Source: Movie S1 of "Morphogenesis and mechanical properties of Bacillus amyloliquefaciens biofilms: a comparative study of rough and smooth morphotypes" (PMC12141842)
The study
The authors compare two natural variants of one wild-type strain, B. amyloliquefaciens L-17, named rough and smooth after their colonies on agar. They study colony spreading, growth of pellicles (biofilms floating at the air-liquid interface) and pellicle mechanics.

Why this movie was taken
To follow pellicle formation in both variants side by side. Two uncovered rectangular dishes (stated size 4.6 x 6.2 cm) hold 25 mL of inoculated glucose-enriched minimum medium, kept still at 23 °C without further feeding. Top dish: smooth; bottom dish: rough. These are ordinary camera photographs, with no fluorescent marker; brighter, whiter areas scatter more light. Bright streaks near the dish walls can be light reflections. One picture every 15 min; the printed clock runs from 6.0 h to 97.0 h. There is no scale bar, and the dishes look wider than their stated proportions, so the picture may be stretched or cropped.

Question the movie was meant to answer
How does the liquid and its surface change over time in each dish, and do the two variants differ in timing, movement or final appearance?

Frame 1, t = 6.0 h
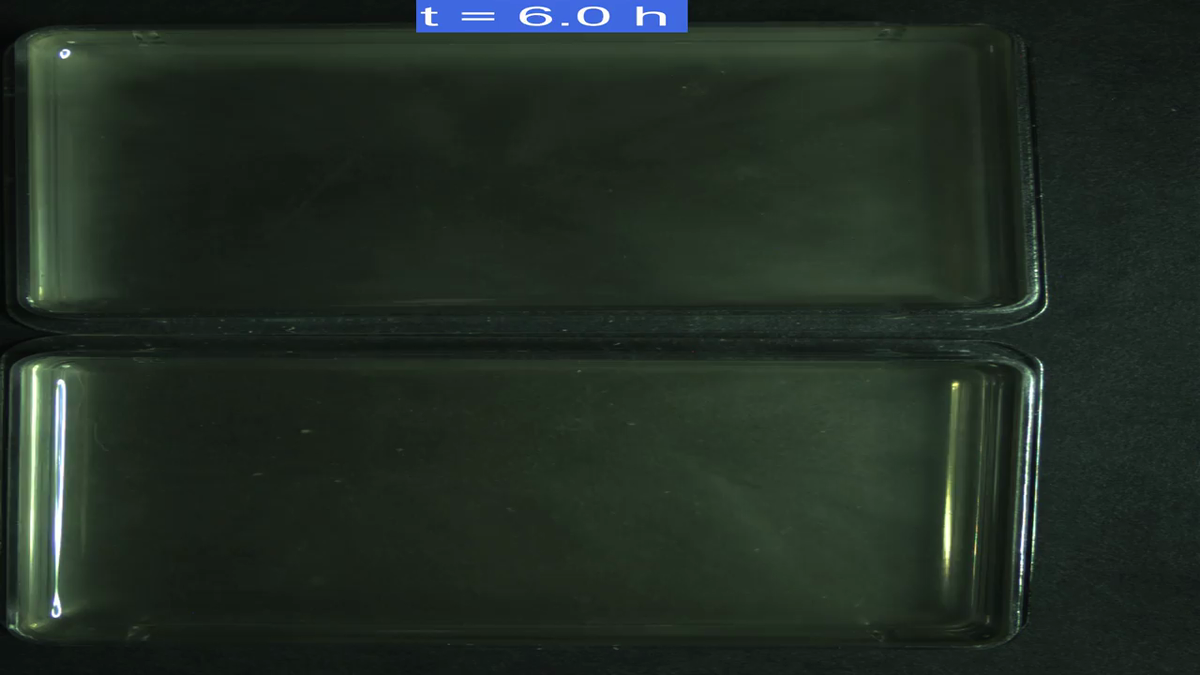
Two natural variants of one *Bacillus amyloliquefaciens* strain, smooth (top dish) and rough (bottom dish), are at an early stage of growth in still, glucose-fed medium, with no visible pellicle in either. In related *Bacillus*, oxygen enters only through the surface and respiring cells soon deplete it below, so flagellated swimmers gather near the air. Some then switch off motility, stay joined as chains and secrete exopolysaccharide, amyloid-like protein fibres and a hydrophobin-like coat, which bind them into a floating, water-repellent sheet. Growth of that sheet against the walls can compress it until it buckles into wrinkles. Since both dishes share medium and temperature, differences in timing, movement or texture should mainly reflect how the variants swim, chain and build matrix.

At 6 h both liquids remain dark and largely see-through, meaning that too few cells or aggregates have accumulated to scatter much light. Neither surface shows folds or a continuous film. The faint, uneven haze could be dilute cells beginning to collect, but uneven lighting would look similar in a single frame. The few specks in the rough dish are probably dust or small clumps, and cannot be called pellicle founders yet.

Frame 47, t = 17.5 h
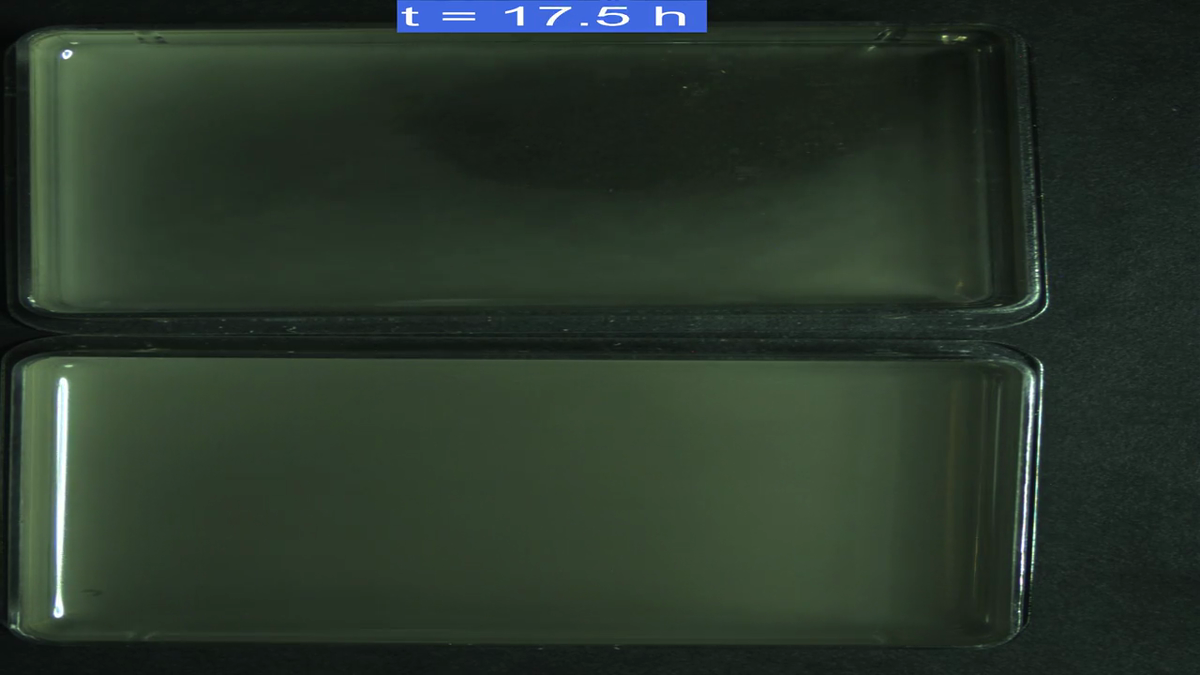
The rough variant has grown into a dense, well-dispersed suspension, while the smooth population stays thinner and is redistributed within its dish. In the rough dish, turbidity rises slowly at first, faster from about 10-12 h, and by a similar amount almost everywhere, veiling the view through the liquid. This fits multiplying cells kept dispersed, though chaining or released polymer could add scatter. The rough specks stayed fixed until the cloud hid them, so they were probably debris below the surface rather than pellicle founders.

In the smooth dish, a clear patch becomes distinct by 9-10 h and persists with shifting edges. Until about 11 h one side of the dish gains haze while the other loses it; growth cannot remove scatter, so cells must be moving. Oxygen-directed swimming, evaporation-driven convection or settling could do this, and the view cannot separate them. Under *B. subtilis* pellicles, swimming, chemotactic cells gather into dense streaks, whereas motility and chemotaxis mutants cloud the liquid evenly (PMC6499031), so the variants may differ in collective swimming. Neither surface shows wrinkles or an obvious film, although a thin, transparent film could escape detection.

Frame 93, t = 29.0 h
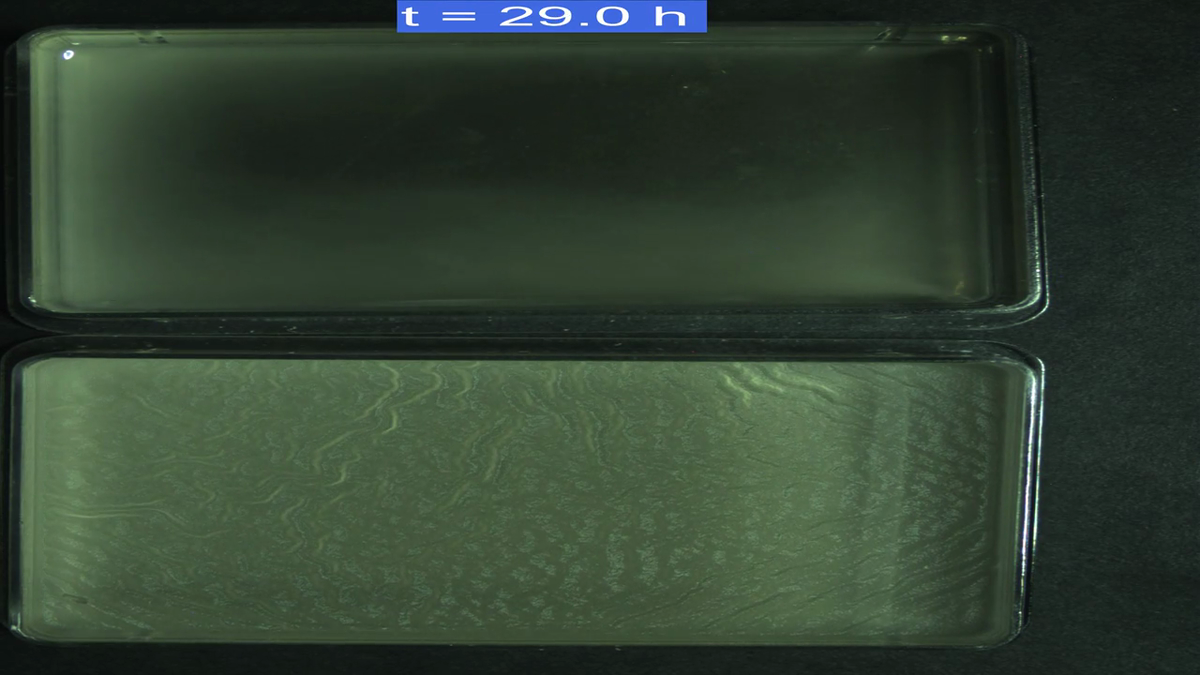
The rough variant has assembled a continuous pellicle and buckled it. By 19.5 h the mirror-like reflection beside one wall turns grainy, so cells and matrix are probably already roughening the air-liquid interface. Fine relief becomes visible at about 21.2 h near the opposite end and one long wall, and reaches nearly the whole surface by 23 h. The sheet may mature in that order, or the light may reveal slopes there first; no single founder is seen. At 23.5-24 h this fine relief is suddenly gathered into regular, curved rows of bright glints, spaced about one-thirtieth of the dish length apart. Such even spacing is what a cohesive film does when compression first buckles it. The glints peak at 24 h and then fade as long, winding ridges emerge and sharpen to 29 h, so compression is probably concentrating from many small waves into fewer, larger folds.

The smooth variant still shows no folds: its clear zone widens and shifts while the surrounding haze thickens modestly, and its small corner reflection stays sharp. One faint pale patch becomes detectable in the clear zone at 28-29 h. Any surface film must be thin and flat.

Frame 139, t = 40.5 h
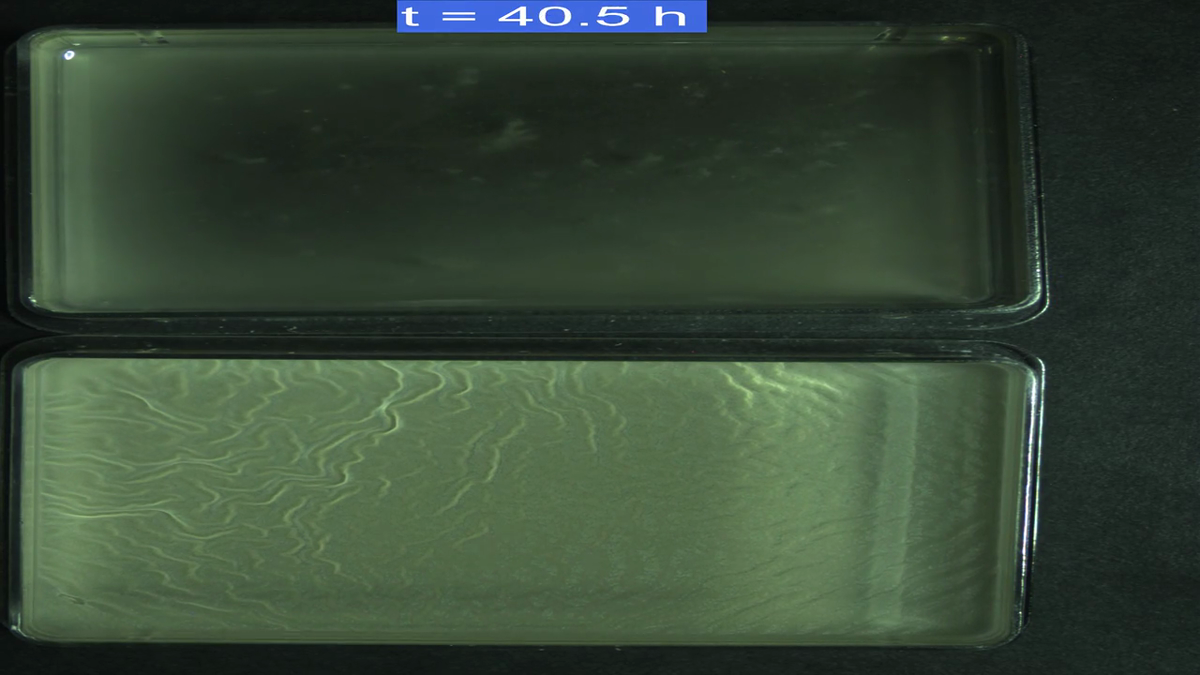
The rough pellicle is concentrating its compression into a persistent set of folds. Until about 34 h its ridges lengthen, sharpen and join, mostly toward one end and along the adjoining wall, while the fine flecks fade and the central sheet becomes flatter. Afterward the folds deepen almost in place, so the sheet is probably cohesive and held at the walls, with new material taken up by existing folds rather than new ones. Gradual brightening fits more cells and matrix. In other thin films, thickening favours broader folds over fine ripples, which may explain the lost texture; uneven wall attachment or thickness could localise the folding.

The smooth variant now forms discrete aggregates: one pale patch, only just visible in the clear zone at 29 h, brightens and enlarges about fourfold while drifting only slightly, and others join it by 38–40 h. These are probably matrix-bound flocs or patches of early film, but their depth is unclear. Its surface still lacks folds, so its assembly is later and patchier.

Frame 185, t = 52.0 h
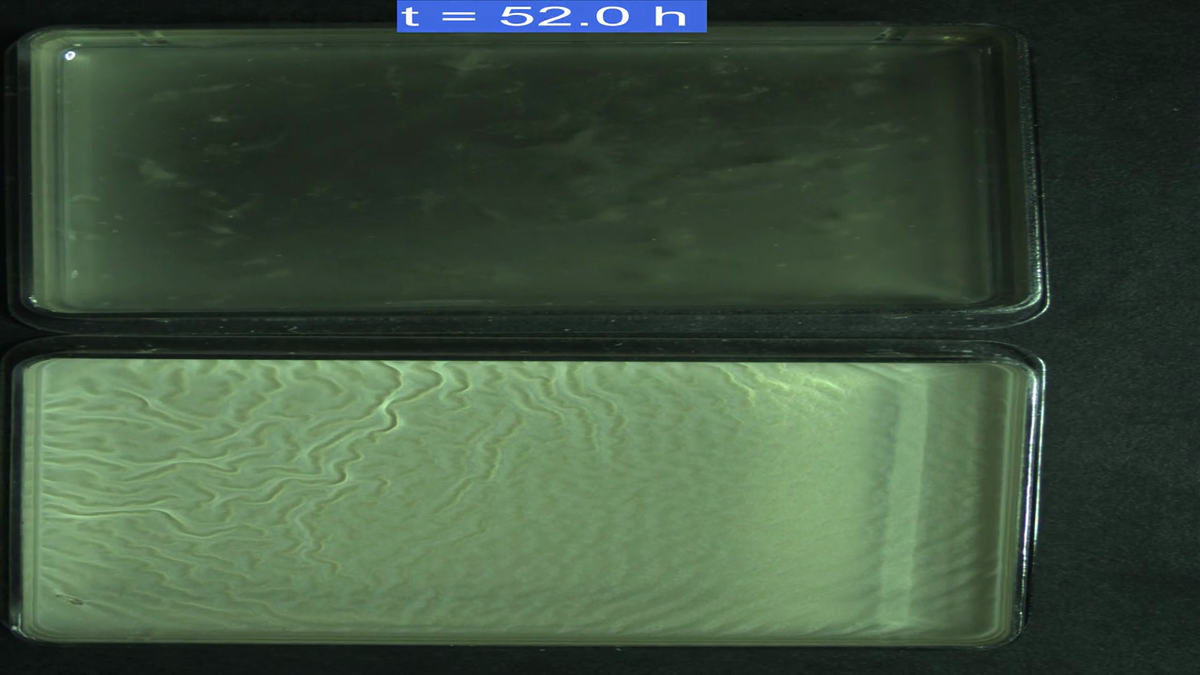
The rough pellicle is thickening and has begun a second round of buckling. It whitens steadily while the smooth dish hardly does, so added cells and matrix are more likely than a lighting change. The old folds nearly keep their positions, but from about 46 h shallow undulations emerge near the long walls, and by 50-52 h they ripple across the formerly flat centre. This corrects my view that existing folds would absorb the new growth: compression has probably built up again between them. Their spacing is close to that of the first rows at 24 h, so it gives no sign that a thicker sheet now bends into broader waves. The folds also begin to move very slightly apart, so the visible sheet is not being narrowed by falling liquid.

The smooth variant's aggregates multiply until about 46-50 h. They are carried outward from the middle of the dish toward both ends, slowly at 42 h and at about 1% of dish length per hour by 50-52 h, and are drawn out into faint wisps. This mobility argues against a wall-anchored film and favours loose, weakly bound flocs carried by a spreading flow, though their depth remains unclear. No folds appear.

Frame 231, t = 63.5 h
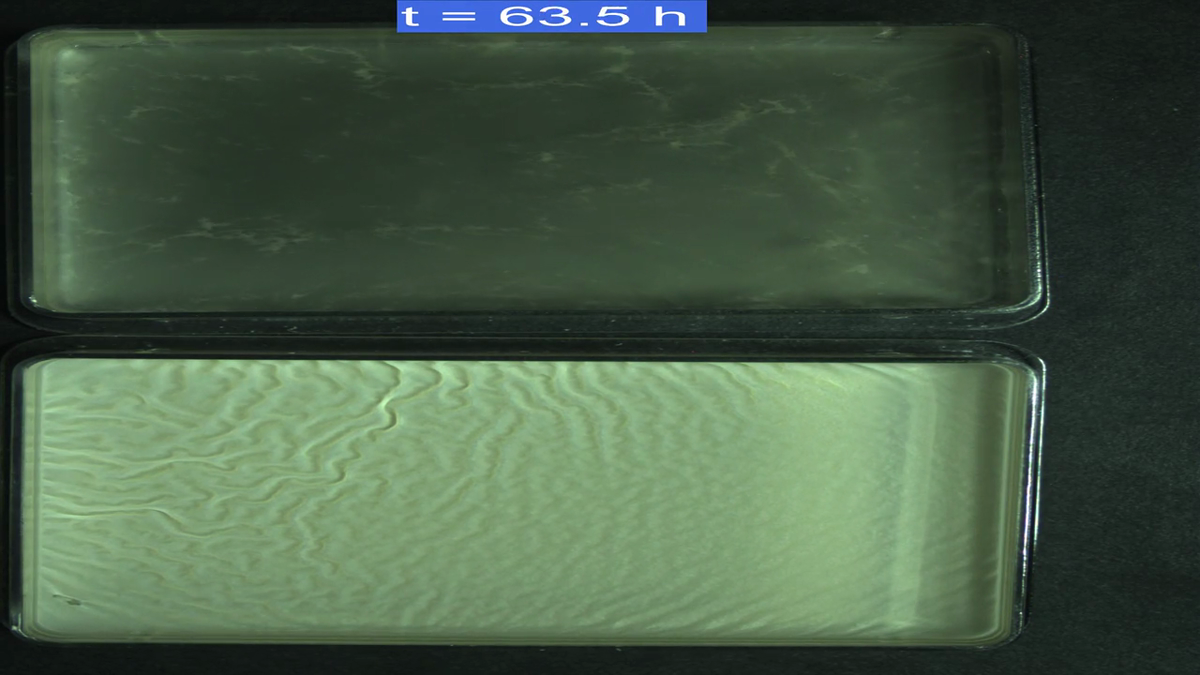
The smooth variant is probably assembling a surface film, about 40 h after the rough one, while material spreads outward across the dish. Its wisps move from the middle toward both ends and both long walls, reaching about 3% of dish length per hour at 58-60 h. Meanwhile they sharpen into thin, branching strands. From about 61 h the strands slow to roughly 1% per hour, just as the reflection along one end wall turns patchy and then diffuse and the sharp corner glint is lost, much as the rough dish's reflection changed before its pellicle appeared. Cells and matrix may therefore be linking into a weak network that resists flow at the interface. What drives the spreading is not shown: convection, surface-tension gradients from secreted surfactant, or expansion of the film itself could do it, and stretching flow could also draw flocs into threads. The haze evens out, but no broad folds form.

The rough pellicle extends its second buckling: undulations fill the centre and advance toward the flatter end, while the oldest ridges round off and move slowly apart, by about 1% over these hours. Slower whitening fits further thickening.

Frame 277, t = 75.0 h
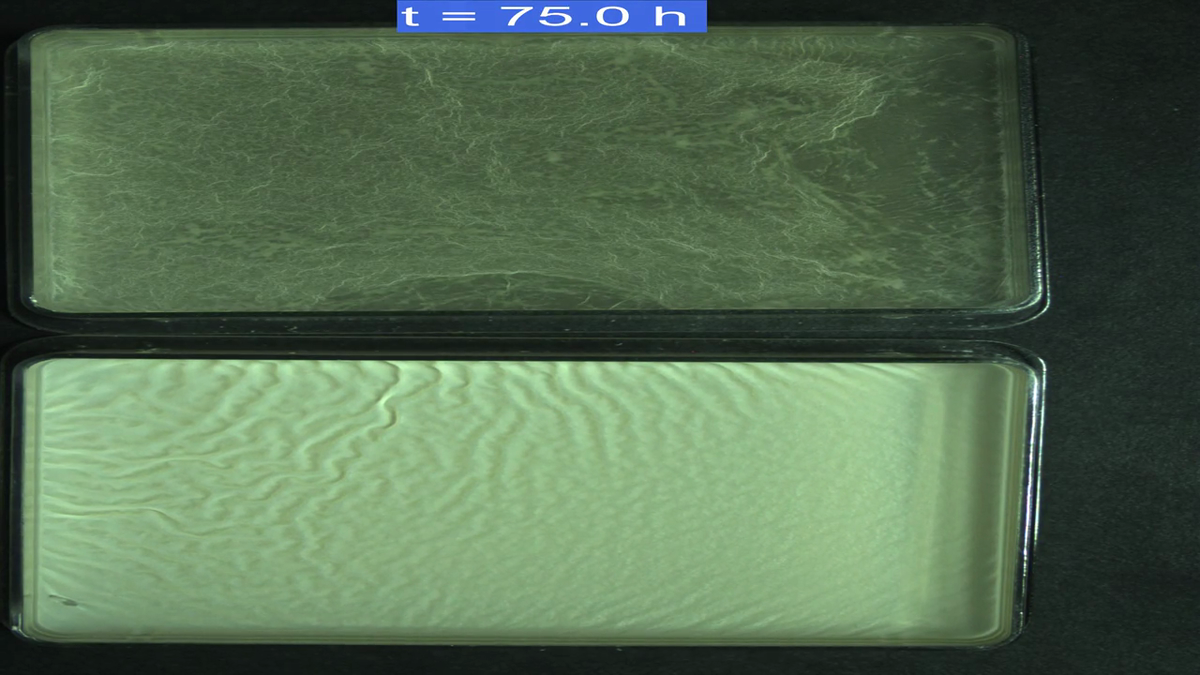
The smooth variant has assembled a nearly continuous pellicle and begun to wrinkle it, roughly 50 h after the rough one. Its pale strands are still sliding outward at 63.5 h, at about 1% of dish length per hour, but slow steadily and all but stop by 68-70 h, while the formerly clear liquid between them turns hazy. A film reaching from wall to wall would arrest surface flow in this way. Only then, at about 70-71 h, does fine grain appear, sharpening into a dense mesh of thread-like creases by 75 h. Because it arises almost everywhere together, growth of a film that can no longer spread, and so is compressed, fits better than spread from one patch. The creases are much finer than the rough folds, suggesting a thinner or softer sheet. Smoother areas near one end and along one long wall are probably thinner or less compressed.

The rough pellicle whitens slightly. Its oldest ridges soften, faint fine relief extends into the flatter end, and the whole fold pattern keeps moving slowly apart, by about 1% over these hours. Thickening probably continues, with the sheet still being extended toward the walls.

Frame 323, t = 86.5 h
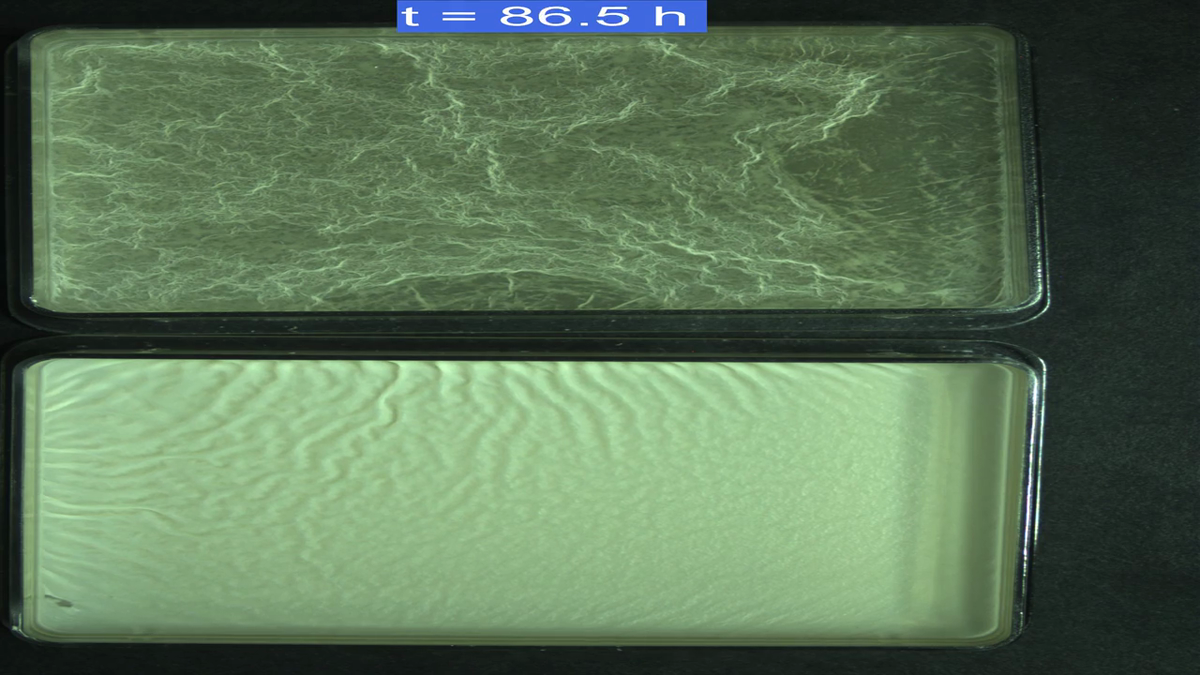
The smooth pellicle is concentrating its compression into fewer, stronger folds, as the rough sheet did between about 25 and 34 h. From 77 h onward its fine mesh gives way to selected creases that brighten, thicken and join into branching ridges almost in place, while the film between them stays translucent. The film also shortens slightly along the dish, so folding probably takes up film and stacks it into these ridges, although cells or matrix could also accumulate along them. Short creases now enter the smoother areas near one end and along the long wall, so these carry film too, probably thinner or less compressed.

The rough pellicle keeps its fold pattern but loses relief, by about a fifth across the middle of the sheet and less near the adjoining long wall, with little further whitening; the flatter end keeps its faint grain. Its folds meanwhile move outward, extending the pattern by about 1.5-2% over these hours. The smooth film does the opposite along the dish, so this is not a camera effect. The rough sheet is probably being stretched and partly unfolded, with relaxation helping: in *B. subtilis*, pellicle stiffness falls after its peak as cells sporulate (PMC9005697). Filled troughs could contribute.

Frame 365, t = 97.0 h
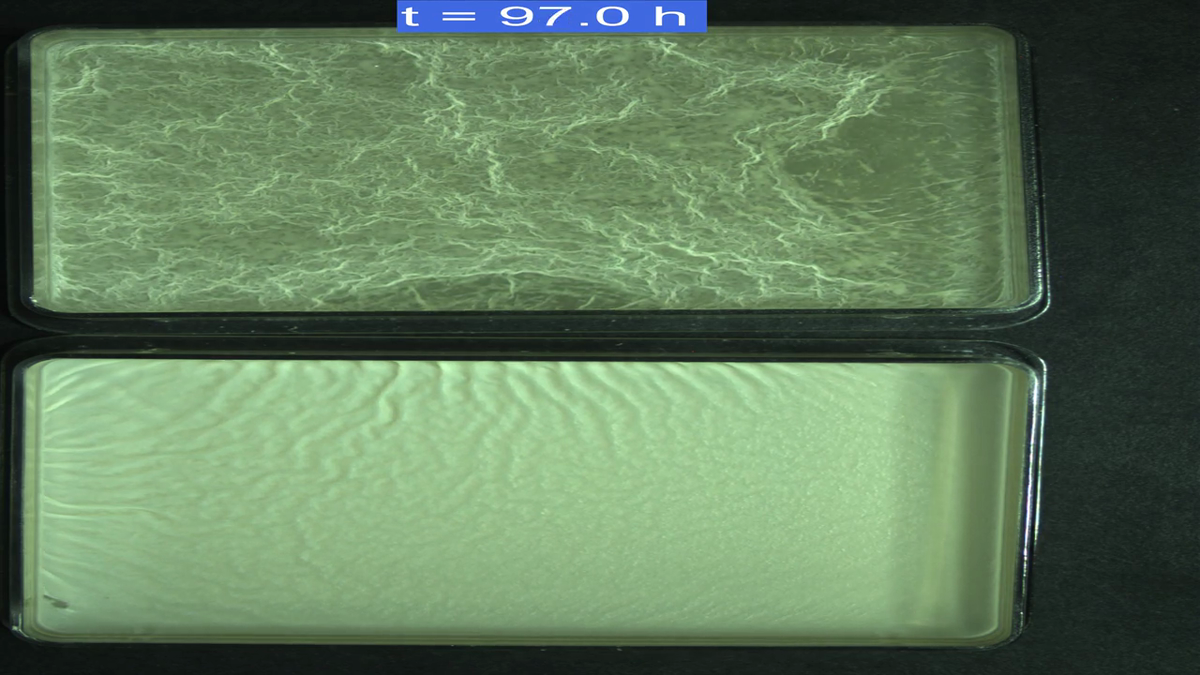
The smooth pellicle is settling into its final fold pattern but is still gaining material: the main ridges keep their positions and their contrast nearly stops rising, so compression is probably being taken up more slowly than between 77 and 86 h. The film between them whitens by about a fifth, faster than before, and the finer creases blur. This fits build-up of cells or matrix in the film itself, or in the liquid below. An oval area near one end brightens as well, yet stays smooth and holds only scattered clumps and short strands, so film there is probably under little compression, and its continuity remains uncertain.

The rough pellicle no longer whitens. Its folds continue to move slowly apart and to lose relief through the middle of the sheet, while the oldest ones persist near one end and the adjoining long wall. This supports a sheet that has stopped thickening visibly and is being stretched and relaxed; nutrient or oxygen limitation could contribute. By 97 h, the rough variant has an opaque, broadly folded sheet, whereas the later smooth one remains translucent and finely creased, so the smooth pellicle does not simply repeat the rough one's course after a delay.

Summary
In both variants, cells grow in still liquid, then join through secreted matrix into a floating sheet that buckles when compressed between the walls. In related *Bacillus*, oxygen at the surface draws swimmers there, and chaining, exopolysaccharide and protein fibres bind them. The matrix proteins TasA, TapA and BslA have been found in pellicles of strain L-17 (PMC12020853); this movie shows none of those molecules.

The rough population clouds its liquid almost evenly from about 10-12 h, roughens the surface by 19.5 h and covers it with fine relief by 23 h. That relief gathers into regular rows at 23.5-24 h, the first buckling. Long ridges sharpen by 29 h and deepen in place, and a second, shallower buckling of similar spacing starts at about 46 h. The sheet whitens, probably by thickening. From about 50 h its folds move slowly apart, about 5-6% in all, and from about 77 h its middle flattens.

The smooth population stays thinner and uneven, with a shifting clear zone. Aggregates appear from about 29 h, multiply until 46-50 h, and are carried outward and drawn into wisps by 52 h. This spreading peaks at 58-60 h as strands sharpen, then slows and stops by 68-70 h. Fine creases appear everywhere at 70–75 h, and some thicken into branching ridges by 97 h.

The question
The movie answers clearly for visible timing, movement and final appearance, but only for one dish per variant. Rough surface relief appears at 21–23 h and long folds by 29 h, whereas smooth creases appear at 70–75 h, roughly 50 h later. The rough liquid clouds evenly and its folds then move only slowly. Smooth haze shifts, and its aggregates and strands slide outward at up to 3% of dish length per hour before the film arrests them. At 97 h the rough sheet is opaque and broadly folded, the smooth one translucent and finely creased.

Causes are answered only partly: depth, thickness, cell number and matrix are not measured, a thin flat film could form unseen, and the smooth pellicle is still whitening at the end.

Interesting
1. Smooth aggregates and strands flow outward from the middle, and creases appear only after that flow stops. The surface may be mobile until a wall-to-wall film forms and growth compresses it. The sequence is clear, but the driver is uncertain: convection, surfactant gradients or film expansion. Floating tracer particles, side-view imaging with fluorescent cells and matrix stains, and a surfactin-negative mutant would test this.

2. The rough sheet buckles twice, then its folds spread apart and its middle flattens while folds persist near one end and the adjoining long wall. The sheet may be stretched toward the walls, for example by climbing them or by following falling liquid, while it relaxes. I am confident of the pattern, less so of the cause. Surface profilometry, cutting the sheet to release stress, and a humidity-controlled dish would separate growth, relaxation and evaporation.

3. Smooth creases stay finer and concentrate into branching ridges, leaving an oval area nearly unfolded. The film may be thinner or softer, with uneven matrix or compression. Confidence is moderate. Thickness and stiffness maps, matrix staining and replicate dishes rotated relative to light and airflow would test this.

